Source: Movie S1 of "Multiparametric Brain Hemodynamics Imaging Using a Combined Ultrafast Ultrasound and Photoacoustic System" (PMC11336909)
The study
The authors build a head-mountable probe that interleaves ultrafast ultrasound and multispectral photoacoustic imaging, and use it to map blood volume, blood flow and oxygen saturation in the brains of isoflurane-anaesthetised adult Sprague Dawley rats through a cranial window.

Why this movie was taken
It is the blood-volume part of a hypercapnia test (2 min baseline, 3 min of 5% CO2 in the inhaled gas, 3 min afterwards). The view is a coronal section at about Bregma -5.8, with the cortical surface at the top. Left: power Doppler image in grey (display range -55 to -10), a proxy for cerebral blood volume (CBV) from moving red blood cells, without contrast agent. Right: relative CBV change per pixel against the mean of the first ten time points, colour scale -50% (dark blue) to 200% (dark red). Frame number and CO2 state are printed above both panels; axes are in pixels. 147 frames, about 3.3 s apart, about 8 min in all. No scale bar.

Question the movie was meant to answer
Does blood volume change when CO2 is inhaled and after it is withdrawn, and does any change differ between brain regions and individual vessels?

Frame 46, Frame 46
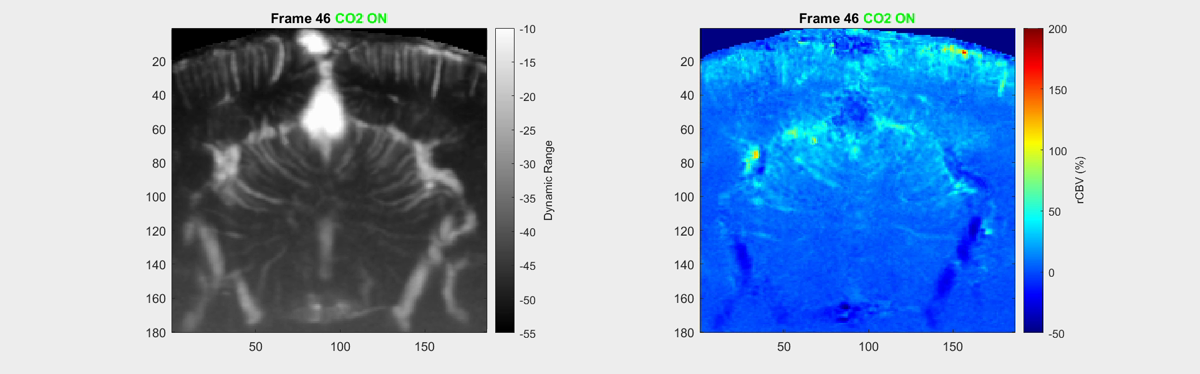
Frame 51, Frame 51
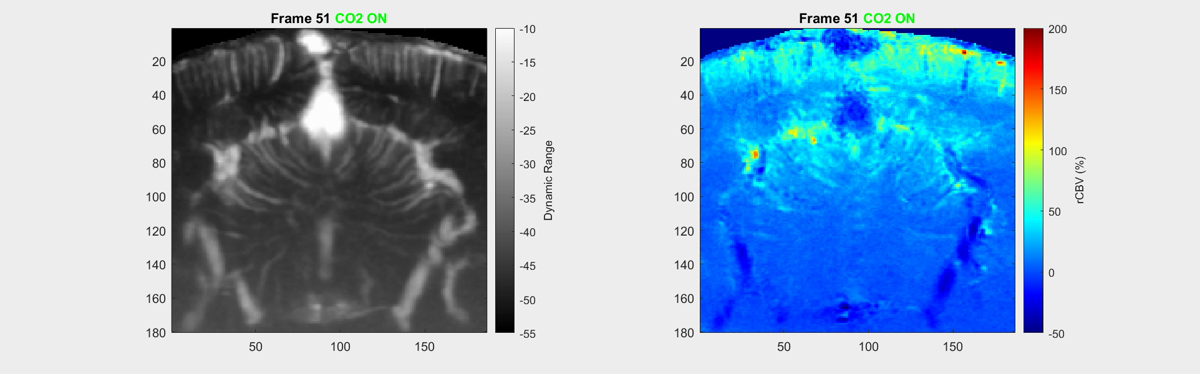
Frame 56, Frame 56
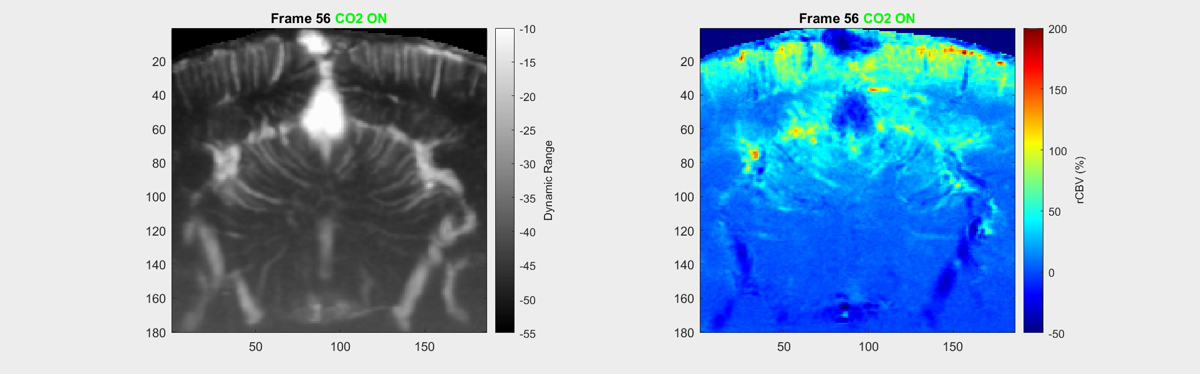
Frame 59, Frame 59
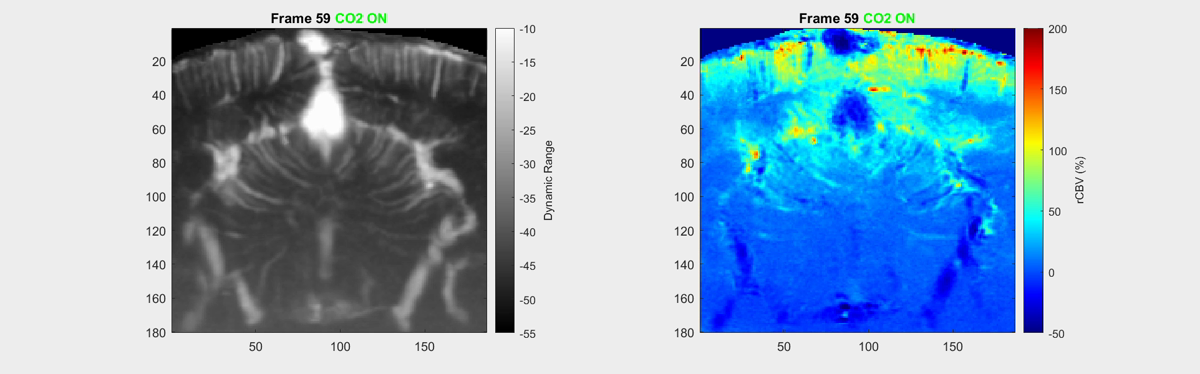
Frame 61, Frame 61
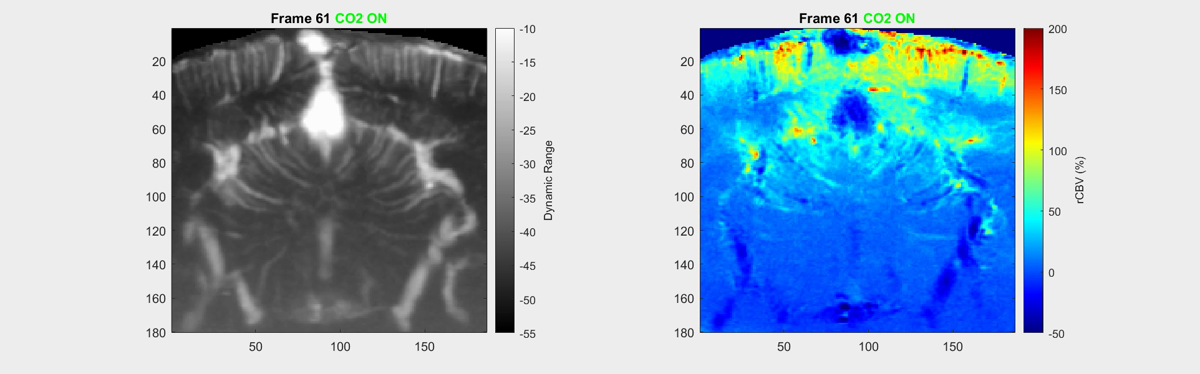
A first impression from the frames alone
Basal trunks follow a loop: low while cortex fills, back at or above baseline while it is still full. Frames: when upper cortex is about 40-60% up during onset (51), both trunks are clearly below baseline. At a similar cortical level during washout (104), one trunk is slightly above baseline and the other nearly recovered, and the raised trunk stays up to the end. Trunk signal is therefore not a simple function of how full the cortex is. The averaging seems symmetric in time, because both ends of the movie are grainier, so it should not by itself reverse the order. Inference: the trunks may track a fast upstream variable such as arterial pressure, cardiac output or red-cell echo strength, while cortex tracks slower tissue pH. The notes report no matching speed increase in the trunks, which weakens a purely flow-driven loss of echo.

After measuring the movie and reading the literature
Some deep vessels dim before the cortex fills
In one rat breathing CO2, four of seven vessel regions at the base of the brain lost ultrasound signal about half a minute ahead of the filling of the cortex but recovered almost together with it, and the cause is not known.

Breathing CO2 widens small cortical vessels and the cortex fills with blood. The first reader noticed that vessels at the base of the brain do not mirror this: at the same cortical level they are darker while the cortex fills than while it empties. This is one run in one rat; no second animal or CO2-free run could be tested.

I decoded the change map frame by frame and compared seven basal regions with the cortex at 50%. The gap between washout and onset excludes zero in six of seven and exceeds five points in five. It is small in the left lower limb and absent in the right lateral vessel. Only the left upper trunk is clearly above baseline at that point (-14% to +7%); the right upper is near zero and the right lower still at -9%. Deep patches without vessels show no such gap. Averaging, in-plane movement and frame scaling do not produce it. With linear drift removed the direction holds, though weakly in two regions.

Timing corrects the interpretation. In four of seven regions the fall leads cortical filling by 7-10 frames, about 24-34 s, yet recovery leads by one frame or less. In the other three the onset lead is not established: the right upper trunk drifts before CO2, the basal midline is too variable, and the right lateral vessel lags if anything. So these trunks are not simply a fast signal beside a slow one. The loop reflects early onset plus incomplete return: cortex stays about 25% up, the left upper trunk about 14% up, the right lower about 5% down.

The cause is untested and the evidence is split. In the velocity movie three of six basal segments, all right-sided, slow or lose valid pixels during CO2, which suits reduced flow. On the left, where the loop is largest, the segment speeds up while power falls. That suits a measurement effect: fast flow loses signal when tilted pulses are combined, and the dorsal ventricular vessel also dims while speeding up. Velocities come from the same echoes, so they cannot decide. Vessel identity is uncertain too; several segments show descending flow.

The paper reports falls in the sagittal sinus and ventricle, but plots no basal trunk or loop in what I could see; supplementary images S9-S11 could not be opened. The nearest work shows an early carotid fall before cortical filling in mice after brief CO2. This is a new case of that kind. Arterial pressure, end-tidal CO2 and pre-compounded echoes in several rats would decide.

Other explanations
1. Faster flow dims the trunk through the measurement (about 35%). Compounding 7 angles over 525 us assumes still scatterers; moving ones can lose signal (PMC5999343). From 525 us and about 15 MHz I calculate a vertical Nyquist speed near 48 mm/s, so 30-40 mm/s would lose visible amplitude (inference). For: the left upper trunk region dims while its S2 segment speeds up, and the dorsal ventricular vessel dims while its share of pixels at the speed limit rises from 0.06 to 0.67. Against: 3 right segments show lower, not higher, speed, unless those fits failed. Reduced red-cell aggregation at higher shear is a sub-case, untested.
2. Drift or partial volume as the main cause (about 15%). For: right upper drifts before CO2; left upper never returns. Against: after drift removal the sign holds in 7 of 7, with at least 6 points left in 5.
3. Averaging, in-plane movement or frame scaling (under 5%): tested and rejected. Out-of-plane shift is untested.
4. Shadowing by the filling cortex (under 5%): it would follow cortex on one line and dim deep tissue, which stays within +/-2%.
5. Fixed-rank clutter filter reacting to deeper breathing: untestable without raw data.

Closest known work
Nearest: PMC11369082 (opened, passages read): in mice, 10 s of 20% CO2 gives an early ~10% fall of functional-ultrasound signal in the internal carotid, about 3 s before the cortical rise, with a ~1 mmHg pressure fall. Same: a large basal vessel dims before cortex fills. Different: there a known artery, fast-flow filter, brief strong CO2 and a transient fall. Left as new here: in rat with 3 min of 5% CO2 the fall is sustained, recovery is nearly simultaneous with cortex in 4 of 7 regions, and one trunk ends above baseline; vessel identity is unknown.
PMC11336909 (source; opened): falls in sinus and ventricle, no basal trunks.
PMC5999343 (opened, passages read): signal loss from compounding moving scatterers; no CO2.
Other searches gave nothing closer by title or opening; those hits were not opened.

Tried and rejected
Two-frame coincidence: rejected by full curves, matched levels and bootstrap.
Averaging-made loop: rejected with a synthetic 5-frame mean; a 3-frame lag does give a loop of 0.31.
Vessel displacement: rejected in plane.
Per-frame gain: present in the grey panel, absent from rCBV.
Generic deep-tissue drift: null patches go the other way.
Linear drift alone: sign survives in 7 of 7, small in 2.
'Trunks are fast both ways': rejected for 4 of 7, which lead washout by 1 frame or less.
Onset lead as a general rule: not established in 3 of 7.
Trunks following cortical arterial or venous speed: loop shrinks for left upper (0.50 to 0.31 and 0.36) but does not close.
S3 oxygenation timing: too noisy.
S2-to-S1 registration: only moderate (correlation 0.48), so S2 segments were measured in their own pixels and their match to S1 trunks is approximate.
All trunks as arteries: not supported; S2 shows descending flow in several segments, though aliasing could falsify the sign.

